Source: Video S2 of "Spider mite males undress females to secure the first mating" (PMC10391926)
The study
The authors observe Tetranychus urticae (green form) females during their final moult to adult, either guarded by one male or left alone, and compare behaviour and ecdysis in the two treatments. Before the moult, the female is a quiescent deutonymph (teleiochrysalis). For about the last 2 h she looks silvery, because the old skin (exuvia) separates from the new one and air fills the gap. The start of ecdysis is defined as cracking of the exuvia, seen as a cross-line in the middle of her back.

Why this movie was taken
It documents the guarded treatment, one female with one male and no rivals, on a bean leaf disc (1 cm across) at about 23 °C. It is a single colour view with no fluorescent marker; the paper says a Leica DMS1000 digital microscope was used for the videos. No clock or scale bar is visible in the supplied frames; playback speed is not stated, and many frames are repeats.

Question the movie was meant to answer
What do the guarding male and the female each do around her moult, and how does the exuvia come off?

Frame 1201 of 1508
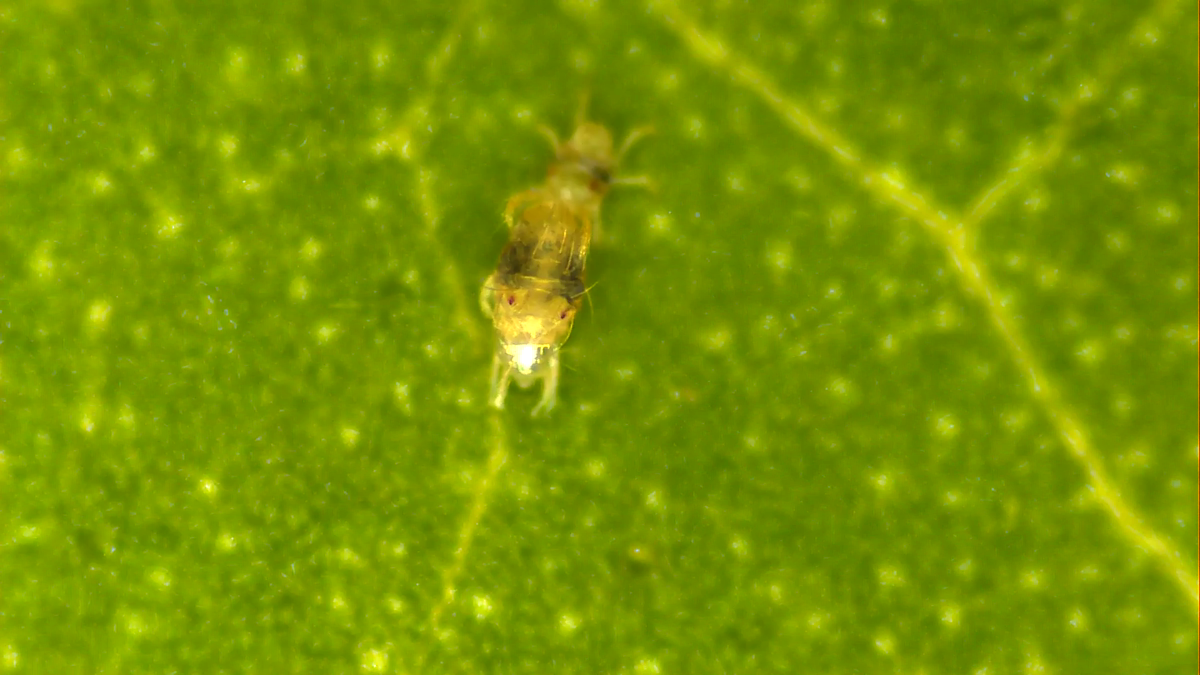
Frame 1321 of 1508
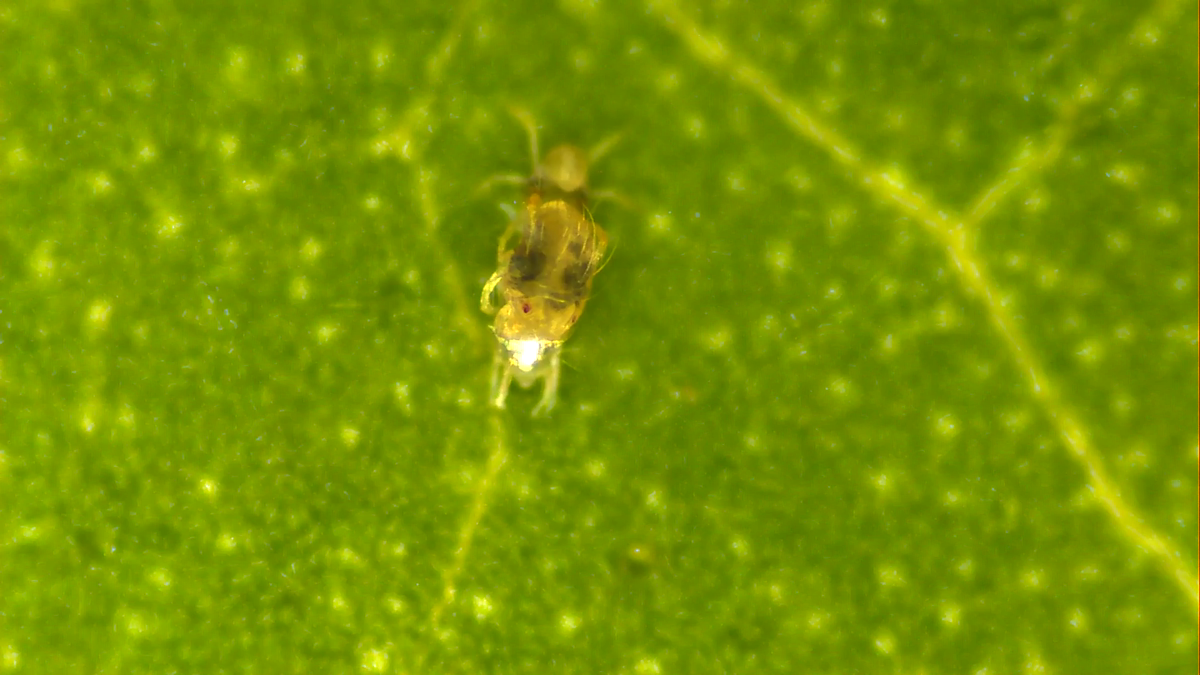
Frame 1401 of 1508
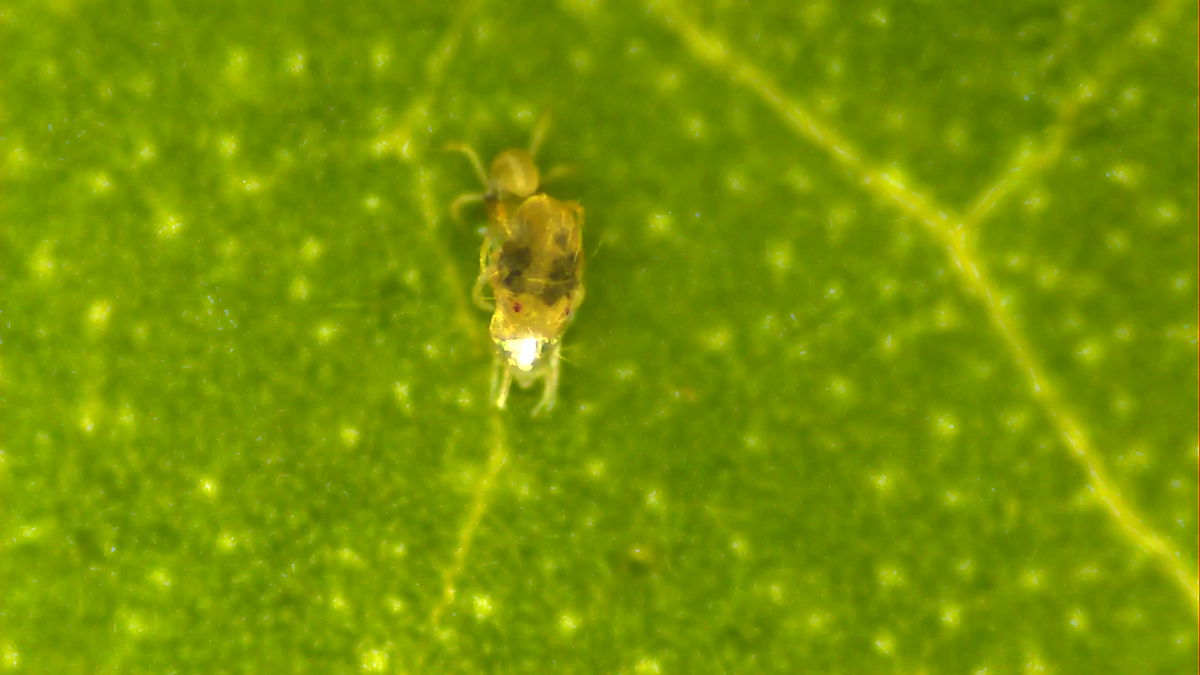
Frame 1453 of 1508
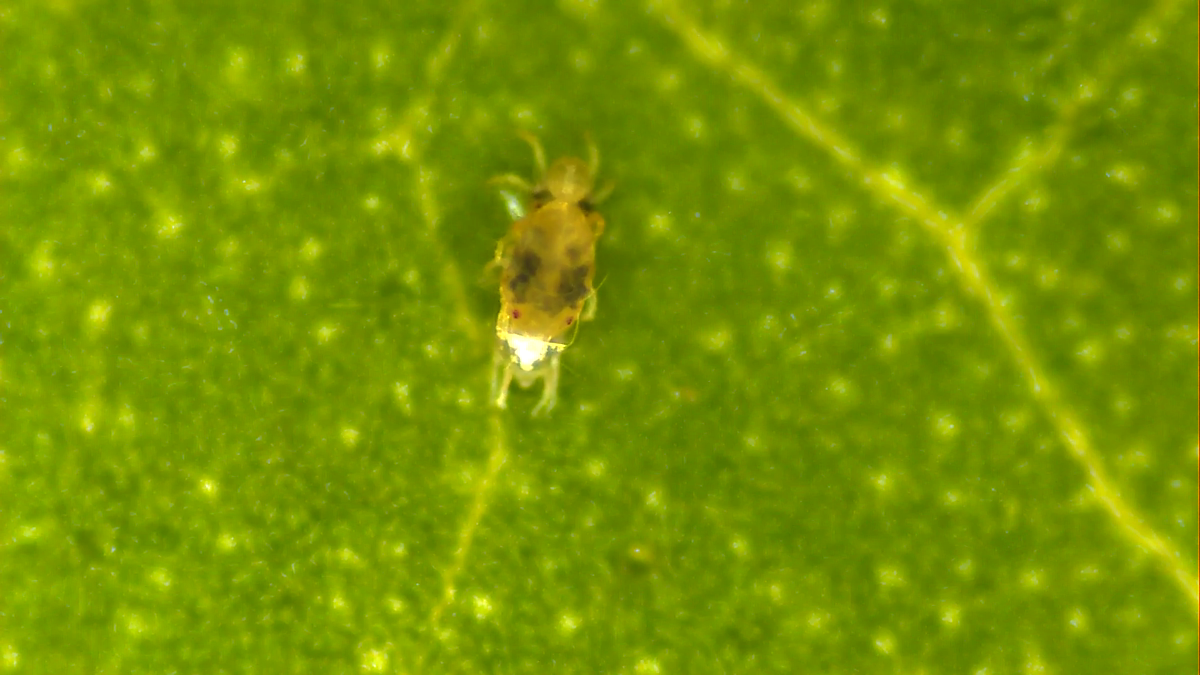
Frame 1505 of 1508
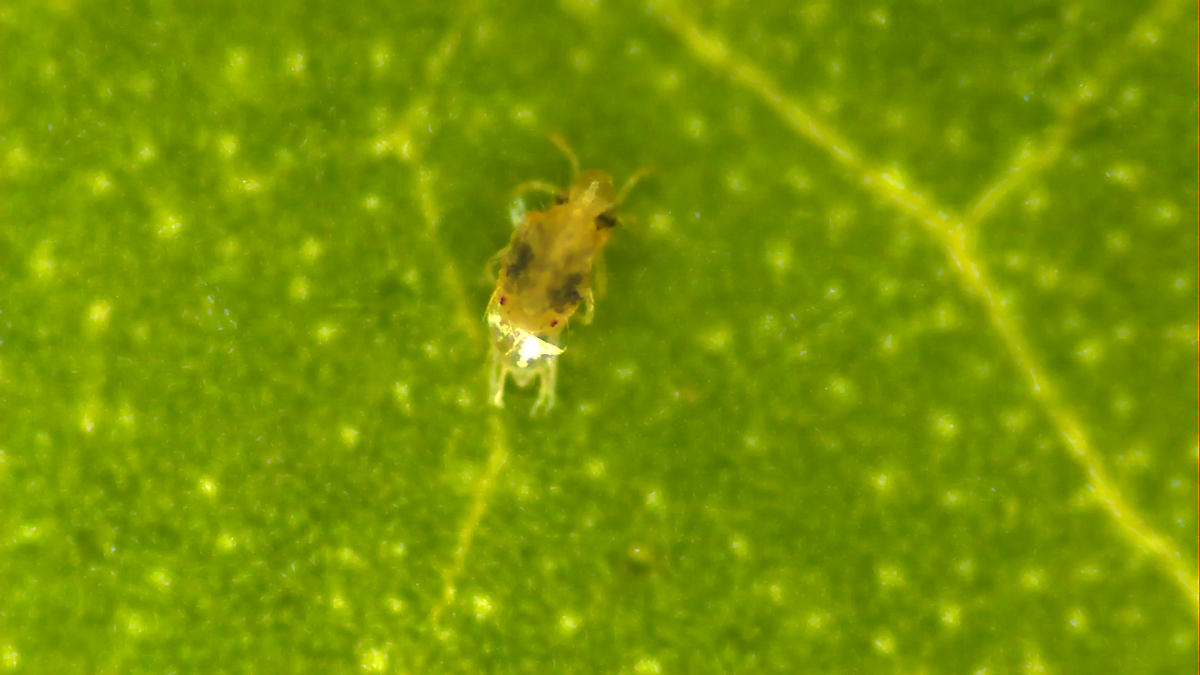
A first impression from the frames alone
Probable mating posture reached before the female's front end has left the old skin. Seen: the male's forebody is under her tail, his dark gut spots flank it, and by 1505 the tapered tip of his hind body meets and overlaps her tail end, while the bright cap and pale foreleg sheaths remain. Established: males of this species bend the hind body when attempting to mate, and first-male sperm takes precedence. Inference: rear-first stripping would expose the genital region early and let a guarding male mate while she is still anchored and unable to walk away. Genital contact and sperm transfer are not visible.

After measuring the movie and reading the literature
Male mite takes mating pose before moult ends
In both filmed guarded pairs, the male spider mite slid under the female's bared rear and curled his tail up to hers while the old skin was still in place over her front end, a behaviour the paper itself already reports.

Genital contact and sperm transfer cannot be tested in these top-view movies. What can be tested is posture and the state of the old skin, and on both the first reader is right; the paper already reports the behaviour.

Two-spotted spider mite males guard a female through her last moult. In the main movie the male, after baring her rear, slides forward under her tail; his forebody passes beneath at about frames 1195-1261. His long pointed abdomen becomes a short round knob, and the pair's outline shortens from 298 px at 1120 to 248 at 1261 and 212 at 1507. From about 1453-1471 a tapered tip lies on her tail by eye. The slide starts earlier than the reader's frame 1419.

Her front skin is still there. The sheaths of the old forelegs move no more than 2 px to the end, whereas the same test in the unguarded movie detects the skin coming away. But the cap tilts and a gap opens beside her forebody by 1474-1507: she is partly covered and partly drawing out, and sheaths may be empty.

The second guarded pair, in Video S1, shows the posture more clearly: the male folds his abdomen over his own back and brings it to her raised tail while the cap is on, and the outline shortens from 304 to about 230 px. So the posture is present in 2 of 2 guarded pairs. The single unguarded female in Video S3 emerged front first, which fits but cannot prove that the male causes the rear-first order.

Some measurements do not help. Length is flat during the contact phase, a colour profile between the two tips does not separate contact from no contact, and the region is blurred. Contact rests on viewing alone. I put mating posture at 93% and real coupling or an attempt at it at about 80%; continued skin-pulling is the main rival for posture, a failed attempt for coupling.

The paper states that males expose the genital opening by pulling off the posterior skin, that mating follows immediately, and that some males inseminated females whose front was still partly covered. Figure 1 plots only ecdysis duration; the graphical abstract adds no mating view. Spiders that mate with moulting females (PMC4660273) and pupal-mating butterflies (PMC5792586) are parallels.

Nothing observational remains new. Open are the frequency, sperm storage and the effect on female refusal; the reader's isolation test would address sperm. Score low.

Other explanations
1. He is still stripping skin, and the raised tail is a by-product. For: he pulled the rear skin until about 1200, and the cap still moves at 1450-1507. Against: while pulling, his abdomen is long and straight; in S1 it actively folds while he is under her tail. About 7%.
2. A failed attempt without insertion. For: contact is hidden and the clip ends about 50 frames after it. Against: by eye the tip stays on her tail from 1453 to 1507. About 15%, and not testable here.
3. Only tilt or focus shortens the knob. For: blur increases there. Against: progressive shortening in 2 of 2 guarded movies and a fold seen directly in S1. Below 5%.
4. Her front is already largely free. For: the gap beside her forebody at 1474-1507, and sheaths that would stay put even if empty. Against: the cap still covers her front tip and no freed forelegs are seen. About 10% that the legs are out; partly covered is seen.

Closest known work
PMC10391926 (opened): nearest; same species, movie and claim. Nothing observational is left as new. It gives no count of matings on half-shed females and no sperm or daughter check.
PMC3742417 (passages read): T. urticae males guard and mate when the female moults; half-shed females not mentioned in those passages.
PMC4660273 (passages read): Argiope males copulate with moulting, immobile females, with paternity tested; the benefit is escaping cannibalism.
PMC8074507 (passages read): widow spider males open subadult cuticle days before the moult.
PMC5792586 (passages read): some Heliconius males break the pupal case and mate before full emergence.
PMC12968121 (passages read): mating in the mite Raoiella indica, using females one day after the moult.

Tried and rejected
Splice at 1453: rejected, motion is continuous. Video S1 after 3613: a cut back to a view like its start, not counted. Video S3 has a similar cut near 3301. First pair-length measure was clipped by its crop and redone. Red/green notch as a contact measure: dropped, it does not separate frames before and after contact. Pale-pixel foreleg count: too few pixels (18-42) to use; replaced by template matching with leaf and S3 controls. In S1 that match is noisier (shifts to 8 px by 3200 and up to 5 px later, r 0.89-0.95), so it is weaker there. Real time not estimated, as playback speed is unstated.

